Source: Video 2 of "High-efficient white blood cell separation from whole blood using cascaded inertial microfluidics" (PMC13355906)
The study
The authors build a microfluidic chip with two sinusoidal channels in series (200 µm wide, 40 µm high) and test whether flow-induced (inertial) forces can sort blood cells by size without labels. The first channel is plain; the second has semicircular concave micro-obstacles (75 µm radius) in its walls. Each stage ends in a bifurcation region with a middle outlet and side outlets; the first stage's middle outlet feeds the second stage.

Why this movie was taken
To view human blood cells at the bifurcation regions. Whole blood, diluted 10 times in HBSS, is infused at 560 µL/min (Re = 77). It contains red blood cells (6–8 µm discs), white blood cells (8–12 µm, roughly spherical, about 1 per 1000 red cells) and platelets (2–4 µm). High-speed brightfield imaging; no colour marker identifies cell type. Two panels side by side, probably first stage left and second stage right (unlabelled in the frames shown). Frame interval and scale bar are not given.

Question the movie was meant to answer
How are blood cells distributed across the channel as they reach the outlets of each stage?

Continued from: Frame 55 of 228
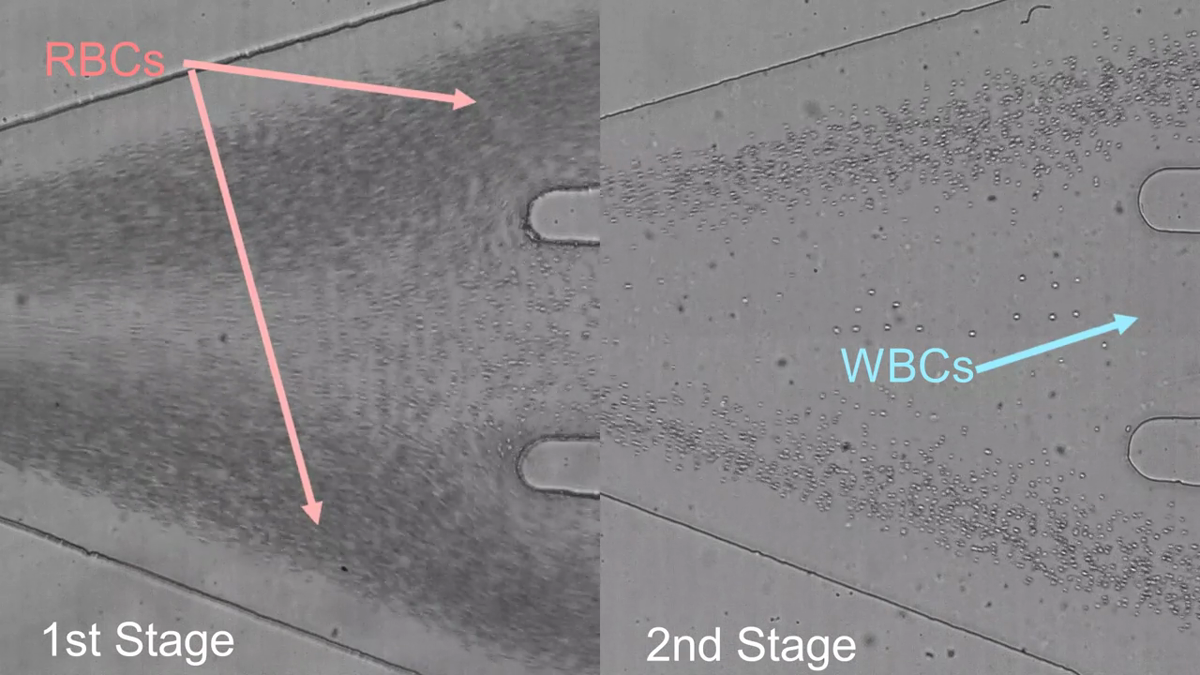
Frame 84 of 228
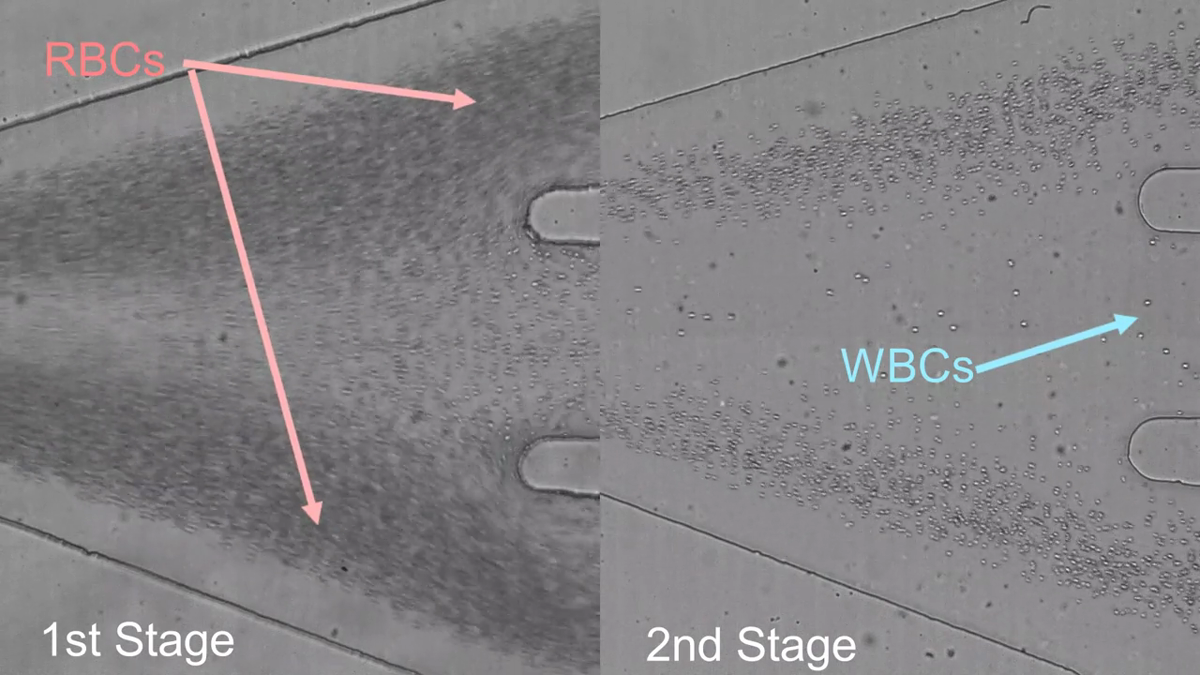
The second stage keeps probable white cells out of the red-cell bands, but holds them only loosely within the middle stream. The earlier groups have been replaced by roughly twenty round cells in ones, twos and threes, including one nearly touching pair. Those two cells were about two cell diameters apart when farther upstream and have closed up within view, by more than the slowing of the flow alone would bring them together. A hydrodynamic interaction, or a small difference in depth and so in speed, probably did this; they did not arrive stuck together.

Cells at the outlet now span about two-thirds of the middle opening, so the central margin I described last time belonged to that group and is not constant. One cell lies just inside a divider, already entering the middle outlet, which shows that cells at this fringe can be collected there. Its strong contrast resembles that of the midstream cells, so it is more likely a white cell than a stray red cell. Other stragglers still lie inside the opposite red-cell band.

The first-stage red-cell bands and sparser core persist, with only passing fluctuations in crowding.

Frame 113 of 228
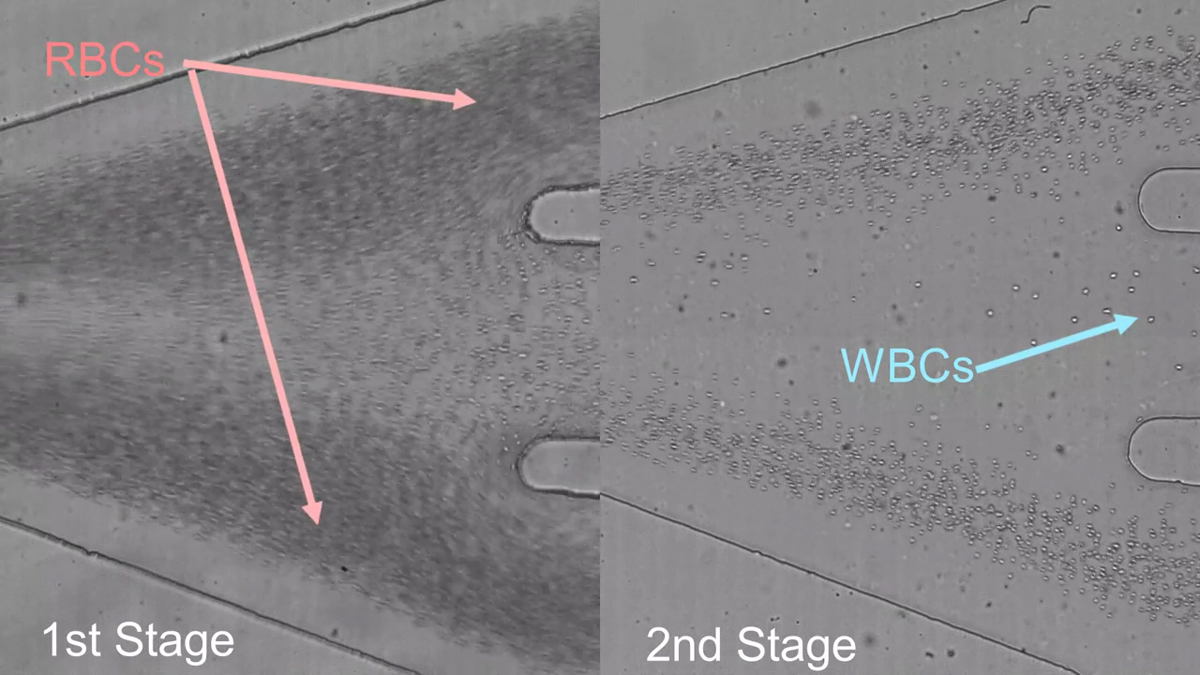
The second stage still keeps probable white cells out of the red-cell bands, but those passing now are biased to one side. The nearly touching pair came apart before leaving through the middle outlet, the gap growing to about two cell diameters, so those cells were not adhering; an encounter in the flow explains them better.

Roughly twenty round cells occupy the middle stream. Most, both the group nearing the outlet and a looser one far upstream, lie between the midline and one red-cell band, leaving the other half of the middle opening almost empty. With so few cells this could be chance. Alternatively, the last bend of the sinusoidal channel may leave a slight offset, since its secondary flow pushes cells in one direction until the next bend reverses it. A lasting bias would narrow the safety margin on that side; the previous cells were spread more evenly, so it is not established.

One cell is again heading for a divider's inner corner on the crowded side, its outlet undecided. The first-stage bands and sparser core persist, so the upstream supply shows no sustained change.

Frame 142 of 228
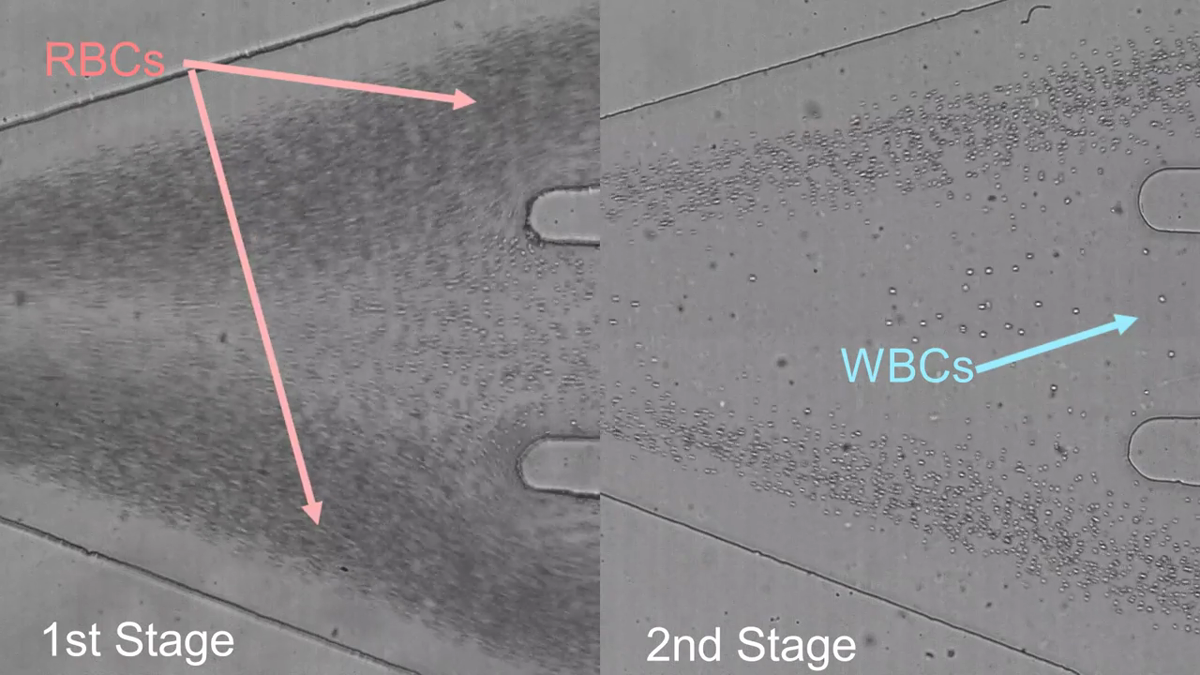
The second stage keeps delivering probable white cells to the middle stream, and a slight one-sided bias now looks a little more plausible. The cells near the outlet last time have left view; the one heading for a divider's inner corner passed inside it into the middle outlet. A new loose group of about fifteen round cells has come in from upstream. It too lies mainly between the midline and the same red-cell band, although it reaches the midline and stays clear of that band. Two successive groups leaning the same way fit a small offset left by the last bend, but chance or shared arrival from upstream remains possible.

The group was already together when it came into view; it slows as the channel widens and stays together without merging into a band. A few cells travel on the other side, two of them close to the inner edge of the divider there, so the opposite fringe is not empty.

The first-stage red-cell bands and sparser core persist, with only passing fluctuations, so the first stage still passes red cells into the second.

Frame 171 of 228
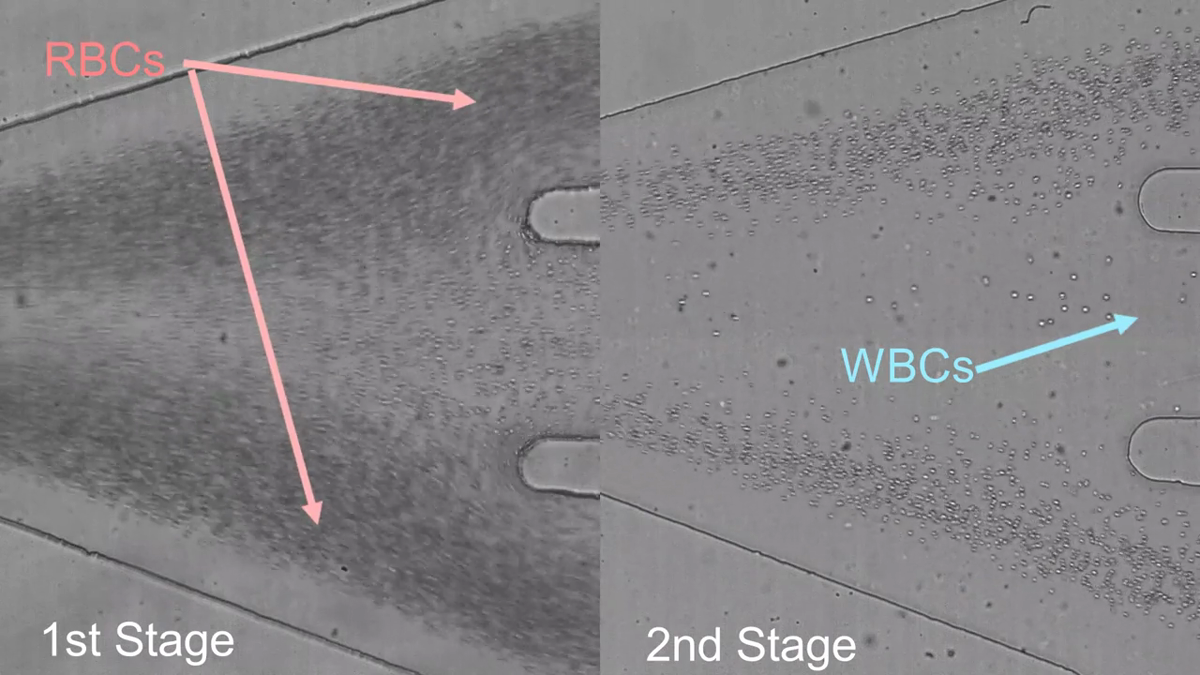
The second stage continues to keep probable white cells out of the red-cell bands, and their one-sided bias is now better supported. The group near the outlet has been replaced again, and nearly all of the roughly ten round cells nearing the dividers lie between the midline and the same band as in the last two samples, though clear of that band. Three replacements leaning the same way make chance less likely. A slight offset left by the channel's last bend, or unequal resistance in the outlets, could cause it. A looser group far upstream lies closer to the midline. Cells followed down the expansion keep nearly the same fractional position between the red-cell bands, so the bias is carried along and widened with the stream rather than built up here; this later group should leave less off-centre.

The inner fringes still limit purity. Stragglers, probably red cells, run level with the divider on the crowded side, and a lone cell passes just inside the opposite divider into the middle outlet. Its type cannot be told here.

The first-stage red-cell bands and sparser core show only passing fluctuations, so the supply to stage two looks unchanged.

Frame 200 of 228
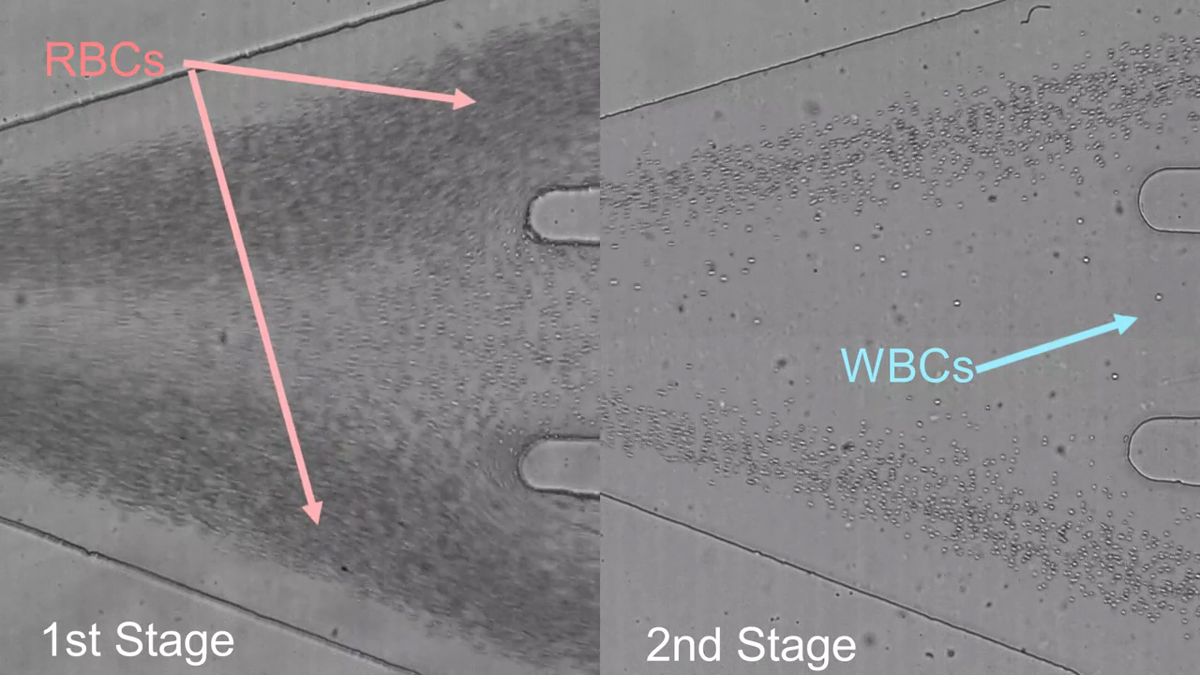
The second stage still keeps probable white cells out of the red-cell bands, and their lean toward one side arrives with them. The earlier outlet group has been replaced by only a few scattered round cells near the dividers. Most of the roughly fifteen to twenty cells behind them, including a loose cluster far upstream, lie between the midline and the same band as before, so the bias does not need to build as the streams spread. An offset set by the last bend fits. Unequal outlet resistance fits less well, because the two red-cell bands stay symmetric about the midline that the middle cells miss.

The margin on that side is thin: some round cells travel close to the band's inner fringe, where probable white cells and stray red cells are harder to separate by eye.

The first-stage red-cell bands and sparser core only flicker in density. Middle cells nevertheless arrive more patchily than independent cells should: over the frames so far, their counts vary about one and a half to two times as much as chance predicts, while red cells at the band fringes vary about as chance predicts. Something upstream therefore probably groups them, without any change in the sorting.

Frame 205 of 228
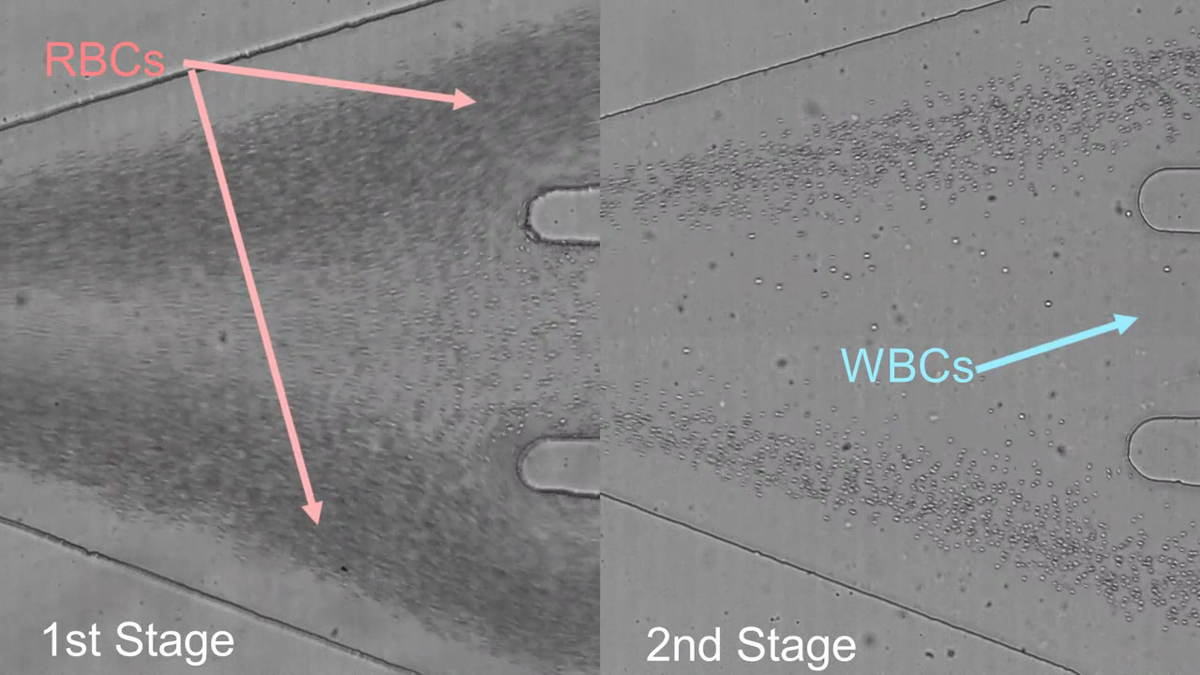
The second stage is passing the same cells on rather than sampling a new group, so their continued lean toward one side adds no independent evidence of bias. Three neighbouring round cells, probably white cells, advance in nearly the same formation, and two leading cells have gone out of view in the middle outlet.

The clearest sorting step is at the divider on the crowded side, where the flow starts to part. Two cells that approached it as neighbours are separating: one bends slightly inward into the middle outlet, while the other drifts slightly outward and is now almost touching the divider's blunt face. Both lag a cell near the midline, which again fits fluid slowing ahead of the divider. The cell at the tip lies on the inner side of the face, but its outlet is still undecided, as is its type. Passive deflection along diverging streamlines explains this without renewed inertial focusing.

The first-stage red-cell bands and sparser core show no sustained change.

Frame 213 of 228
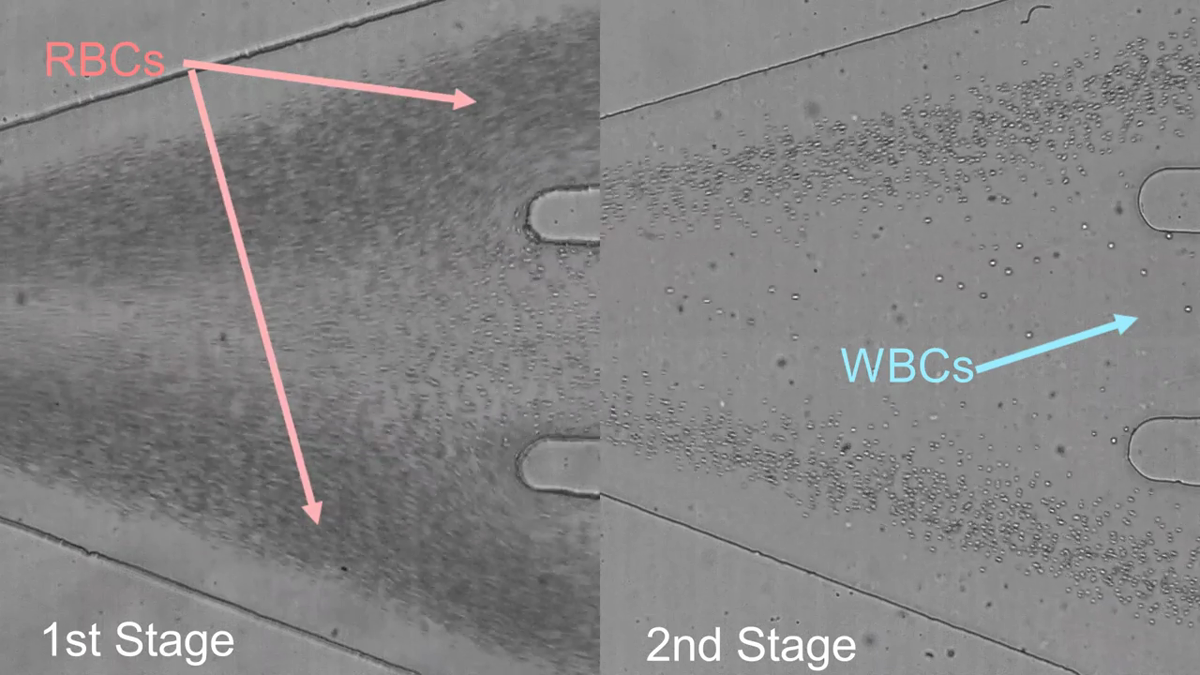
The second stage carries one recognisable group of round cells, probably white cells, down to the outlet without remixing it. The loose cluster that was well upstream last time has advanced to just behind the dividers, broadly keeping its lateral order and still lying between the midline and the same band. Its rearmost cells travelled about 15% farther than the leaders, so the cluster has shortened as the flow slows. This directly supports the idea that the lean is set upstream and carried passively. The few new arrivals behind it lie closer to the midline, so the offset need not apply to every cell.

The cell at the divider's blunt face slowed sharply near the stagnation point, then crept around the inner curve and now lies along that divider's inner edge, inside the middle outlet. Its strong contrast resembles that of the midstream cells, so it is probably a white cell collected despite a near miss. Another round cell of similar contrast now approaches the opposite divider's face, flanked by two fainter, smaller-looking cells, its outlet undecided.

The first-stage red-cell bands and sparser core show no lasting change.

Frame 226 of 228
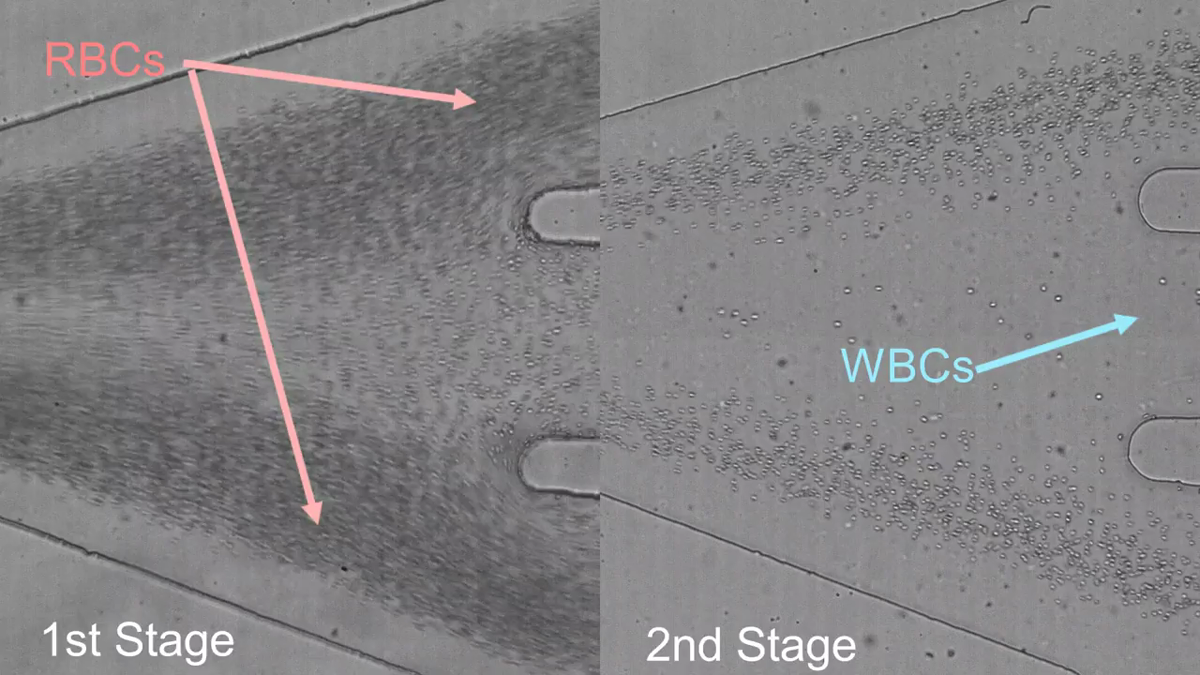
The second stage still keeps most probable white cells out of the red-cell bands, but one has just been lost to a side outlet. The strongly contrasted cell facing the opposite divider nearly stopped at its tip, then slid around the outer side. Of the two fainter, smaller-looking cells beside it, probably red cells, one passed inside into the middle outlet and the other went outside. At this stagnation point the exit therefore depends on which side of the dividing streamline a cell meets, not on its size, so both recovery and purity can suffer.

The off-centre cluster has left view through the outlet end. The round cells replacing it lie closer to the midline, including a tight trio far upstream, so the lean has eased for now. It is not gone as a tendency: about 70% of the probable white cells followed so far passed on the same side. In the companion bead movie, 10-µm beads form two streams on that same side, so a lasting device offset is more likely than chance. In related sinusoidal channels, obstacles placed asymmetrically shift focusing to one side [PMC10278993]; whether that applies here is a guess.

Another cell now travels just inside the opposite divider's line. The first-stage red-cell bands and sparser core persist with only passing fluctuations, so the second stage still has leftover red cells to remove.

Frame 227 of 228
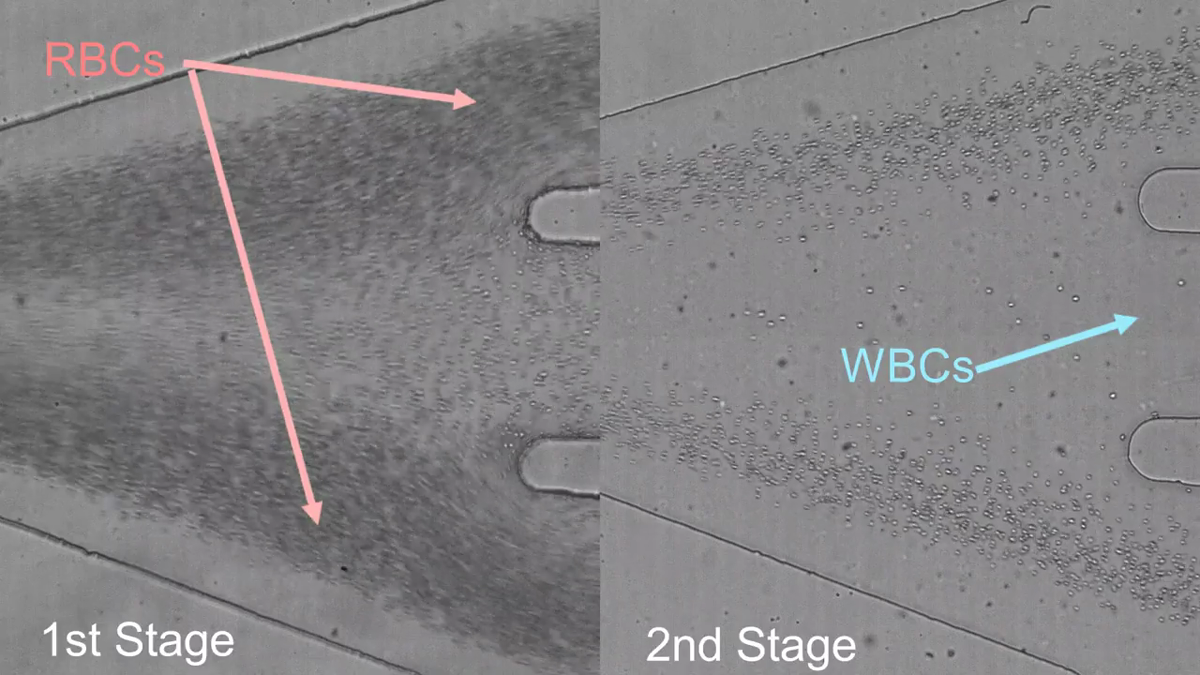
The second stage is carrying the same cells forward without further sorting, so this brief step adds no new evidence about the lean. The tight trio of round cells, probably white cells, stays near the midline and advances about one and a half times as far as the cells nearing the dividers. Its members move almost equally and keep their spacing, with no measurable shortening or sideways spread over so short a step. That is what passive transport predicts for such a compact group, and it does not require the cells to be stuck together. A cell just inside one divider's line moves slightly less than a midline cell at similar range and keeps its lateral position, but its outlet is still not visible.

The first-stage red-cell bands and populated core persist. Over the frames examined, the distribution is therefore steady: red cells mostly lateral in both stages, and a sparse middle stream in the second that is probably enriched in white cells. Purity and recovery would need cell counts from the outlets.

